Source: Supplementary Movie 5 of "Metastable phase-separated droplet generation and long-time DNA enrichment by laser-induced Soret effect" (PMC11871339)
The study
A cell-free system, with no organism. The authors mix two polymers in water, dextran (DEX) and polyethylene glycol (PEG), which can separate into DEX-rich and PEG-rich liquids. A focused 1064 nm infrared laser heats an ITO-coated glass surface locally; the temperature gradient moves dextran (the Soret effect). They use this to make DEX-rich droplets in the PEG-rich liquid and study their behaviour.

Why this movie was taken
As a comparison with laser-made droplets. Here the droplet formed by ordinary, spontaneous phase separation, and the laser is then applied to it. Sample: upper PEG-rich phase of a DEX 6 wt.% + PEG 2.6 wt.% mixture; no DNA is listed. Phase contrast, single grey panel, no fluorescent marker shown. The field is a square with a 33 µm side (the unit prefix is lost in the supplied text; about 0.33 µm per pixel). Playback is 5 times real speed; no clock is printed, and laser on and off times are not given. Many frames are duplicates.

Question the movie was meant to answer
What, if anything, happens to a spontaneously formed droplet during and after laser irradiation?

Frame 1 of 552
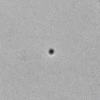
This is a two-polymer liquid with no cells. Dextran and PEG mix poorly in water, so above a threshold concentration they demix into DEX-rich and PEG-rich liquids, each still mostly water. The sample is the PEG-rich upper phase, which should sit close to its coexistence limit: it holds some dissolved dextran, and a DEX-rich droplet can persist in it with little net exchange. Interfacial tension, though very low in such mixtures, keeps a small droplet spherical.

The laser will upset this balance by making a local temperature gradient. In other PEG solutions, PEG tends to leave the hot region, and the resulting PEG gradient can drive dextran toward the heat; warming may also shift the coexistence limit itself. The test is whether a droplet that formed spontaneously grows, shrinks, moves or stays unchanged during heating, and whether any change reverses afterward.

For now a single compact droplet, about 1.8 µm across, sits in otherwise uniform PEG-rich liquid. Its round outline fits a relaxed liquid interface, and its darkness in phase contrast fits a higher refractive index, as expected for concentrated dextran. No second droplet is resolved nearby to fuse with. One frame cannot show whether the laser is already on or whether the droplet's size is steady.

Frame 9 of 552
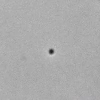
The droplet holds steady over this short interval: its width, round outline and darkness change no more than the flicker between neighbouring frames, so no net gain or loss of dextran is detectable. That fits a DEX-rich droplet close to balance with the surrounding PEG-rich liquid, although slow exchange could go unseen over so few frames. The liquid around it also stays uniform, with no new droplets.

The droplet's centre does not visibly shift either. A freely suspended droplet this small should jiggle by Brownian motion, but the viscous polymer solution and the short interval could keep that below about a pixel. It may instead be resting on the glass, since dextran-rich liquid is usually the denser phase, or be held by the laser. Stillness therefore cannot tell us whether the laser is on, and this stretch serves only as a provisional reference for later changes.

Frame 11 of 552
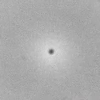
The liquid around the droplet is probably now being heated: a diffuse bright zone appears and strengthens over two frames, reaching roughly 12 µm across and nearly centred on the droplet. Brightening here, opposite to the dark dextran-rich droplet, fits a lower refractive index. Hot water expands and would give this almost at once; PEG leaving the warm region would add to it more slowly. The contrast cannot separate the two, and stray laser light could also contribute. If this is laser onset, the earlier frames are a true unheated baseline.

The droplet keeps its place, round outline and width of about 1.8 µm, but its response has already begun: its contrast against the adjacent liquid falls by about a fifth. Dextran leaving, or water entering, could lower the index difference this way. Optical effects of the heat could also contribute, so two frames alone cannot establish loss. Heating by itself has not made the lone droplet wider. Heat crosses microns in well under a millisecond while polymers take far longer, so most redistribution may still lie ahead.

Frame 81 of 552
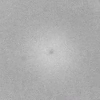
The droplet is dissolving while the liquid around it stays warm: dextran is probably leaving it for the PEG-rich phase. Its darkness falls steeply at first, then more slowly, to about a fifth of the original, yet its width changes by no more than about a tenth. A sphere shrinking at fixed composition would narrow clearly and tend to vanish faster toward the end, so its interior is probably becoming more dilute; thinning against the glass could look similar. Simple defocus would spread the darkness rather than remove it.

The bright zone meanwhile widens and softens, as expected if PEG depletion is spreading outward by diffusion; heat alone should have settled sooner. With less PEG nearby, the mixture could fall below its demixing threshold, making dextran soluble again. Warming could also shift that threshold directly: in other work dextran/PEG mixtures are homogeneous above a critical temperature and separate on cooling (PMC4390863). Any dextran drawn toward the heat is so far not enough to sustain this droplet. It fades in place, without splitting or drifting away.

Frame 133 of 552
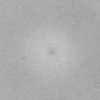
The droplet has stopped fading, and dextran is probably gathering again at the heated centre. The remnant's peak darkness drops only slightly further before holding level, while it broadens by nearly half to about 2 µm and its edge softens. Its total darkness, summed over the patch, rises by roughly a third. Outward spreading or slight blur would leave that total unchanged, so net dextran uptake is likelier, although separating a broad patch from the bright zone makes the amount uncertain. With no sharp edge, this looks like a diffuse dextran cloud rather than a regrown droplet.

The bright zone keeps its extent and dims very gradually, probably as polymers redistribute; incoming dextran would raise the refractive index and cancel some brightening. In the last frame the zone drops abruptly by about a fifth, which may be the first sign of the laser being switched off.

A faint second spot about 9 µm from the droplet, at the zone's edge, stays fixed and keeps the contrast it had before heating. It may be a small dextran-rich droplet or a particle on the glass. Its steadiness argues against a large focus change during heating.

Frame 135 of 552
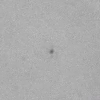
The dextran-rich droplet reappears within two frames as the bright zone around it collapses, so the laser has probably just been switched off. The weak patch darkens and tightens to about 1.5 µm at almost the same place. Without heat-driven depletion, PEG can flow back, again making the mixture unfavourable for dextran. Dextran that had not yet diffused far could then recondense onto the remnant, and cooling may shift the demixing threshold back too. No other droplets form.

The returning droplet holds only about a quarter of the original droplet's total darkness, so most of its dextran really had left. That amount is close to what the diffuse patch contained just before, as expected if dextran already within a micron or so simply drew together; this could be quick, which would explain why recovery is much faster than the fading was. Some refocusing could sharpen the change, but the fixed spot alters little in comparison. The zone's abrupt loss suggests that much of its brightness was thermal or stray laser light, rather than slowly diffusing PEG depletion.

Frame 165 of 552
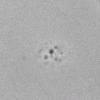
The heated region is now demixing: a cluster of small DEX-rich droplets condenses around the original one, all within about 4 µm, while the liquid farther out stays clear. Dextran probably gathered there during heating, kept dissolved because PEG was depleted. With the laser apparently off, the smaller, faster-diffusing PEG would return before the dextran could spread, leaving the mixture locally supersaturated. Cooling alone is a less complete explanation, since the region had no such droplets before heating. The cluster's summed darkness is roughly one and a half times that of the first lone droplet, so the area has probably gained dextran, although halos make this sum approximate.

Demixing starts close to the original droplet and then extends outward, as expected if dextran is richest near the centre. Coarsening soon follows: an elongated dextran-rich patch gathers into a rounder droplet. A neighbour touching the original droplet then disappears in a single step, just as the original darkens by about a fifth and widens, most likely by fusion. Even so, the original remains paler and smaller than before heating. In the last frame a weak brightening returns around the cluster, possibly renewed heating.

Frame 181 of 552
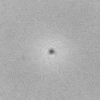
The mixture is returning to one phase around the original droplet, because the laser has probably been switched on again. Within three frames the broad bright zone is back and every satellite is gone, by two routes. The outer ones pale and dissolve, as expected when PEG leaves the heat or warming shifts the demixing threshold. Others shift inward as they pale, and the two nearest disappear just as the original droplet becomes elongated, rounds up about a third wider and moves roughly 0.4 µm. That sequence fits fusion, with interfacial tension restoring the sphere. Heating alone did not widen the lone droplet at the first exposure, so swelling is a weaker explanation.

The enlarged droplet then weakens as heating continues. After only a few frames the zone collapses and the droplet becomes compact and dark, only slightly larger than before, with a faint shoulder beside it; so much of the dextran gained by fusion had probably dissolved again. No new cluster forms in this short pause. Renewed brightening then widens and pales the droplet slightly. Brief heating thus clears satellites without eliminating the original droplet.

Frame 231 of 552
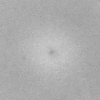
The droplet is dissolving again under what is probably sustained reheating, repeating its response to the first exposure. Its darkness drops steeply, then levels off to within the flicker, leaving a faint, ragged patch roughly 2 µm across with no clear edge. A sharp liquid interface seems to have given way to a shallow dextran gradient, although low contrast could also hide a surviving edge. No satellites return, as expected if the heated liquid is held below its demixing threshold.

The bright zone spreads from about 12 to 16 µm and softens as the droplet fades. PEG diffusing out of the warm region would act on this slower timescale, so PEG depletion remains a good explanation. The off-centre spot only flickers while the droplet fades steadily, so progressive defocus is less likely to explain the whole loss. The persistent central patch suggests that some dextran stays near the heat, perhaps because the gradient drives it inward against diffusion.

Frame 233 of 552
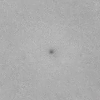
The dextran-rich droplet reappears a second time, again just as the heated zone collapses, so the laser has probably been switched off. The ragged patch barely changes at first while the zone partly dims; then most of the zone's brightness goes and a compact, dark, round droplet about 1.5–2 µm wide stands at the same place. A weak, broad brightening remains around it, as expected if the heat has gone but PEG has not fully flowed back.

Dextran held nearby could recondense quickly as cooling and returning PEG restore demixing, and a surviving remnant would spare it from nucleating afresh. The droplet's total darkness is about that of the patch it replaces, which supports nearby dextran drawing together rather than new dextran arriving. It is still far below the first droplet's, so the return is only partial. Refocusing could sharpen the change, but the off-centre spot alters too little to explain it.

No satellites are clearly resolved yet. After the first switch-off they followed the droplet's return, so their absence here does not rule out accumulated dextran.

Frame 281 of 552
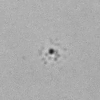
The heated region is demixing again, so satellite formation has followed both long exposures, which supports a repeatable, laser-driven cycle. Small DEX-rich droplets first condense within about 3 µm of the original, then out to roughly 4.5 µm, while liquid farther away stays clear. That spread fits PEG refilling a patch where heating had gathered dextran, richest near its centre.

The original droplet darkens progressively and widens from about 1.5 to 1.8 µm, probably taking up nearby dextran, long after the heated zone collapsed. A neighbour against it darkens, shrinks to a shoulder and disappears within about two frames, while the original darkens by roughly a sixth and becomes round; this abrupt gain favours fusion over slow transfer. The droplet has now regained about its starting size and darkness, with a cluster of satellites in addition, so the region holds more condensed dextran than at the start. Growth then nearly stops, and most remaining satellites persist almost in place, suggesting that local supersaturation is largely spent and further coarsening is slow. Without a broad bright zone, renewed heating is an unlikely cause of the paler liquid between droplets; halos or dextran depletion remain possible.

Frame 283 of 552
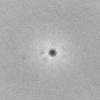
Heating has probably resumed, and the DEX-rich satellites are being lost by two routes, as in the brief exposure. As the bright zone appears and then strengthens to about 12 µm across, the outer satellites pale roughly in place, as expected if departing PEG or warming lets their dextran dissolve again. Only faint traces remain on one flank.

Satellites beside the original droplet seem to fuse instead: two gather into one body that touches it, and by the next frame that body is gone. The original droplet is round again, wider (about 2.4 µm, up from 1.8), and displaced roughly 0.6 µm toward where the neighbour had been, as coalescence would produce. A heat-driven pull or flow, or optical trapping by the laser itself, may have brought them together, but the steps between frames are not resolved.

The droplet's contrast falls only slightly as it widens, so most of the gain is probably added dextran. Heating alone did not widen the lone droplet at the first onset, which makes swelling or defocus weaker explanations.

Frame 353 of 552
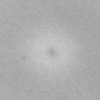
The droplet dissolves a third time under what is probably continued heating, even though fusion had just enlarged it, so the extra dextran did not protect it. Most of its darkness goes early, as the bright zone widens from about 12 to roughly 17 µm and the last satellite traces vanish; it then levels off to a weak patch. This again fits PEG leaving the warm region and making dextran soluble. The off-centre spot keeps its contrast throughout, so a focus change explains little of the loss.

The remnant moves back about 0.5 µm from the fused droplet's centre and stays there, close to where the droplet sat before fusion and near the middle of the bright zone. The heat, or an optical pull from the focused laser, may set where dextran is richest.

Late on, the patch broadens from about 1.7 to 2.5 µm without clearly fading, so its total darkness rises by roughly a third or more. Spreading or blur alone would not add darkness, so dextran is probably gathering as a dissolved, diffuse cloud. No new satellites form.

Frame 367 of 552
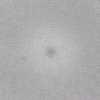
Dextran is probably still gathering at the heated centre, because the diffuse patch now widens and darkens together. It grows from about 2.5 to nearly 3 µm, with slightly stronger contrast against the surrounding liquid; the gain is small and only just beyond the flicker. Outward spreading or simple defocus should have made a wider patch paler, and the off-centre spot stays about equally clear, so this favours net uptake, continuing the rise seen up to frame 353.

The broad bright zone persists almost unchanged until the last frame, when it drops abruptly by about a fifth. Heating therefore probably continued through nearly all of this interval, and the final drop may mark the laser being switched off. A likely driver of the gathering is the PEG gradient, now established, drawing dextran inward. In other work, colloids move away from PEG toward lower PEG concentration (PMC11194826).

The patch still has no sharp edge, and no satellites appear. It could be a concentrated but dissolved cloud, or dextran approaching demixing even under heat; the contrast cannot yet distinguish these.

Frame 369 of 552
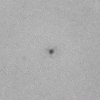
The dextran-rich droplet reappears for a third time as the heated zone collapses, so the laser has probably been switched off. In a single frame step the diffuse, nearly 3 µm patch gives way to a compact, dark droplet about 1.7 µm wide. As PEG returns and the liquid cools, dextran stored nearby probably condenses onto whatever remnant survived; diffusion over about a micron could be this quick. The new droplet accounts for only part, about two thirds, of the patch's total darkness, so some dextran probably remains spread around it. Refocusing might sharpen the change, but the off-centre spot alters little beside it.

The droplet forms near the patch's centre, which supports the idea that the heated spot now sets where dextran is richest. Faint dark extensions reach up to about 2 µm from its centre on three sides, beyond its sharp edge. They may be that leftover dextran beginning to demix into satellites, though none is yet resolved as a separate droplet.

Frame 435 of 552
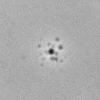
The heated region demixes for a third time. Small DEX-rich droplets condense within about 4 µm of the central one, then fainter ones appear out to roughly 5 µm. The faint extensions at frame 369 were therefore probably dextran already starting to demix. The cluster reaches slightly farther than the last, perhaps because repeated heating has left more dextran nearby.

The central droplet darkens and widens from about 1.7 to 1.9 µm. A neighbour on one flank becomes a bulge on it, and the droplet then rounds up, the clearest sign yet of fusion, with interfacial tension restoring the sphere. Growth then nearly stops, while some satellites keep darkening, so dextran is still condensing locally.

At the end heating has probably just resumed: a broad bright zone about 10–11 µm across returns, and several satellites closest to the central droplet pale while the outer ones stay distinct. Dissolution starting where the liquid is hottest would explain this order. The larger droplet has not yet visibly weakened.

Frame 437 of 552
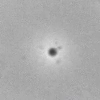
Renewed heating is probably collecting DEX-rich droplets inward as well as dissolving them. As the broad bright zone strengthens, satellites on different sides pale but also converge: two outer ones move about 1 µm toward the centre, and a third moves less and stretches toward the central droplet. The distant spot stays fixed, so this is not stage drift. Thermally driven flow or the PEG gradient could pull droplets toward the heat. So could the focused laser directly, since 1064 nm optical tweezers have trapped larger dextran-rich droplets (PMC4390863). Uneven dissolution could mimic some of the movement.

The satellites closest to the central droplet vanish within one frame step, while it widens from about 1.9 to 2.7 µm and shifts roughly 0.5 µm toward their side. That fits fusion, though contact is not resolved. The droplet is also somewhat paler, as at the first onset of heating, but the lone droplet then did not widen, so most of this gain is probably real. The cluster's total darkness nevertheless falls by more than a third, so much satellite dextran dissolves rather than joining.

Because satellites visibly move inward here, my frame-435 suggestion that dissolution from the hottest region explains their loss was probably incomplete.

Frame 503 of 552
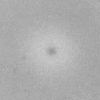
The droplet first gains once more, then dissolves a fourth time, probably under continued heating. In the first frame step the satellite that had been stretching toward it disappears, and the droplet widens further and shifts toward that side, most likely by fusion; the last satellite then fades where it is. From there most of the droplet's darkness goes early, and the remnant narrows to about 2 µm and levels off. The bright zone meanwhile spreads to about 17 µm, again consistent with PEG leaving and dextran becoming soluble.

Early on, the weakening droplet also moves back at least 0.5 µm from its post-fusion position and then stays there, supporting the idea that the heated, laser-lit centre sets where dextran is richest.

Later, the patch broadens to nearly 3 µm without clearly paling. Spreading alone should dilute it, but its total darkness rises by roughly a third or more, so slow dextran uptake driven by the PEG gradient is likelier, as at frame 367. The off-centre spot does not blur as the patch widens, so defocus is a weaker explanation. No sharp interface or new satellites form, so the patch is probably a dissolved dextran cloud, although low contrast could hide an edge.

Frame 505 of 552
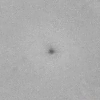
The DEX-rich droplet reappears for a fourth time, probably because the laser has just been switched off again. The diffuse patch, nearly 3 µm wide, changes little as the bright zone first drops by about a fifth. In the next frame step most of that brightness goes, and a compact, dark droplet about 2 µm wide stands at the patch's centre. A weak, broad brightening remains, as expected if the heat has gone but PEG is still refilling the region. Cooling and returning PEG probably make the stored dextran demix again. The off-centre spot changes too little for refocusing to explain the return.

The droplet's outline is slightly lobed, and faint dark extensions reach about 2–2.5 µm from its centre. A relaxed single droplet should be round, so dextran is probably already condensing beside it, as after the third exposure. No separate satellite is resolved yet. This fourth recurrence strengthens the case that the heat-driven fading and return form a repeatable response.

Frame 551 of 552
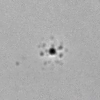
The heated region demixes for a fourth time, and dextran is now coarsening into the largest unheated central droplet yet. Satellites condense close to it first, then out to about 5 µm. The central droplet darkens and widens to 2.2–2.3 µm, mostly early, then nearly stops. During that growth close satellites on one flank vanish while the droplet enlarges and shifts nearly 0.5 µm, as fusion would produce; others may lose dextran to it. Later, two satellites on one flank become an elongated body, then a rounder droplet, as interfacial tension would produce after coalescence. Another approaches until it nearly touches the central droplet.

The broad bright zone is gone and does not return, so this growth is probably unheated. The central droplet measured about 1.8 µm originally, only about 1.5 after the first exposure, then 1.8, 1.9 and now 2.2–2.3, suggesting that dextran accumulates from cycle to cycle. The response repeats, but the original single-droplet state is not restored before the movie ends.

A separate spot about 12 µm away darkens and drifts nearly 2 µm, probably a suspended droplet or particle entering focus.

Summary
Dextran and PEG demix in water, so a DEX-rich droplet can persist in PEG-rich liquid. Exposures below are inferred from a broad bright zone; without a clock or frame rate, I use frame numbers as times. The unheated droplet was steady, about 1.8 µm wide (frames 1–9). Four long exposures followed, roughly at frames 10–133, 181–232, 282–367 and 435–504, with a brief extra one at 165–174. In each long exposure the droplet faded to a weak patch, probably because PEG left the warm region and dextran became soluble; warming may also have shifted the demixing threshold. The patch later broadened, and in the first, third and fourth exposures its total darkness clearly rose, suggesting dextran uptake. When each zone collapsed, a compact droplet returned within a frame step or two (135, 233, 369, 505). Satellites then condensed around it (165, 281, 435, 551), probably from dextran gathered during heating. Reheating removed them by dissolution and probable fusion. The central droplet ended at 2.2–2.3 µm.

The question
The movie answers this largely. A spontaneously formed droplet responds but does not disappear: during irradiation it fades nearly to nothing (frames 81, 231, 353, 503), and afterward it returns at the heated centre and satellites surround it (165, 281, 435, 551). The sequence repeats four times, but the starting state is not restored, since frame 551 shows a larger droplet among many satellites. A focus change is not the main cause: a fixed spot keeps nearly the same contrast with and without heating, and the first droplet to return held only about a quarter of the original darkness. Whether a true droplet survives heating is unclear, because only a diffuse patch remains. In the companion Supplementary Movie 4, a laser-made droplet of similar size fades the same way but is absent when the zone collapses; small droplets that form later are also lost. Laser timing, temperature and polymer concentrations are not shown here, so the mechanism is inferred.

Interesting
First, the region may keep a record of past heating. About 25 frames after each long exposure, the central droplet's darkness was roughly 0.5, 1.0, 1.4 and 1.7 times the original, and the whole cluster's about 1.6, 1.9, 2.8 and 2.9 times. Each cycle could leave dextran behind, helped by fusion. Confidence is moderate, as halos and one droplet limit the measurement. Fluorescent dextran, varied cycle number and long unheated recovery would test it.

Second, the droplet returns almost at once but satellites follow later, so heat loss and PEG return may act on separate timescales. I am fairly sure of the order, less of the cause. Imaging labelled PEG and dextran with a temperature-sensitive dye, and varying PEG length, would separate them.

Third, satellites moved inward as heating resumed (frames 166, 437), and neighbours probably fused with the central droplet (168, 283, 437–438). Heat or PEG gradients might transport whole droplets, but the focused 1064 nm beam could also trap them directly, as reported for larger DEX-rich droplets (PMC4390863). Confidence in the movement is moderate, in its cause low. Inert tracer beads, and an unheated focus on uncoated glass, would help distinguish flow, droplet migration and trapping.

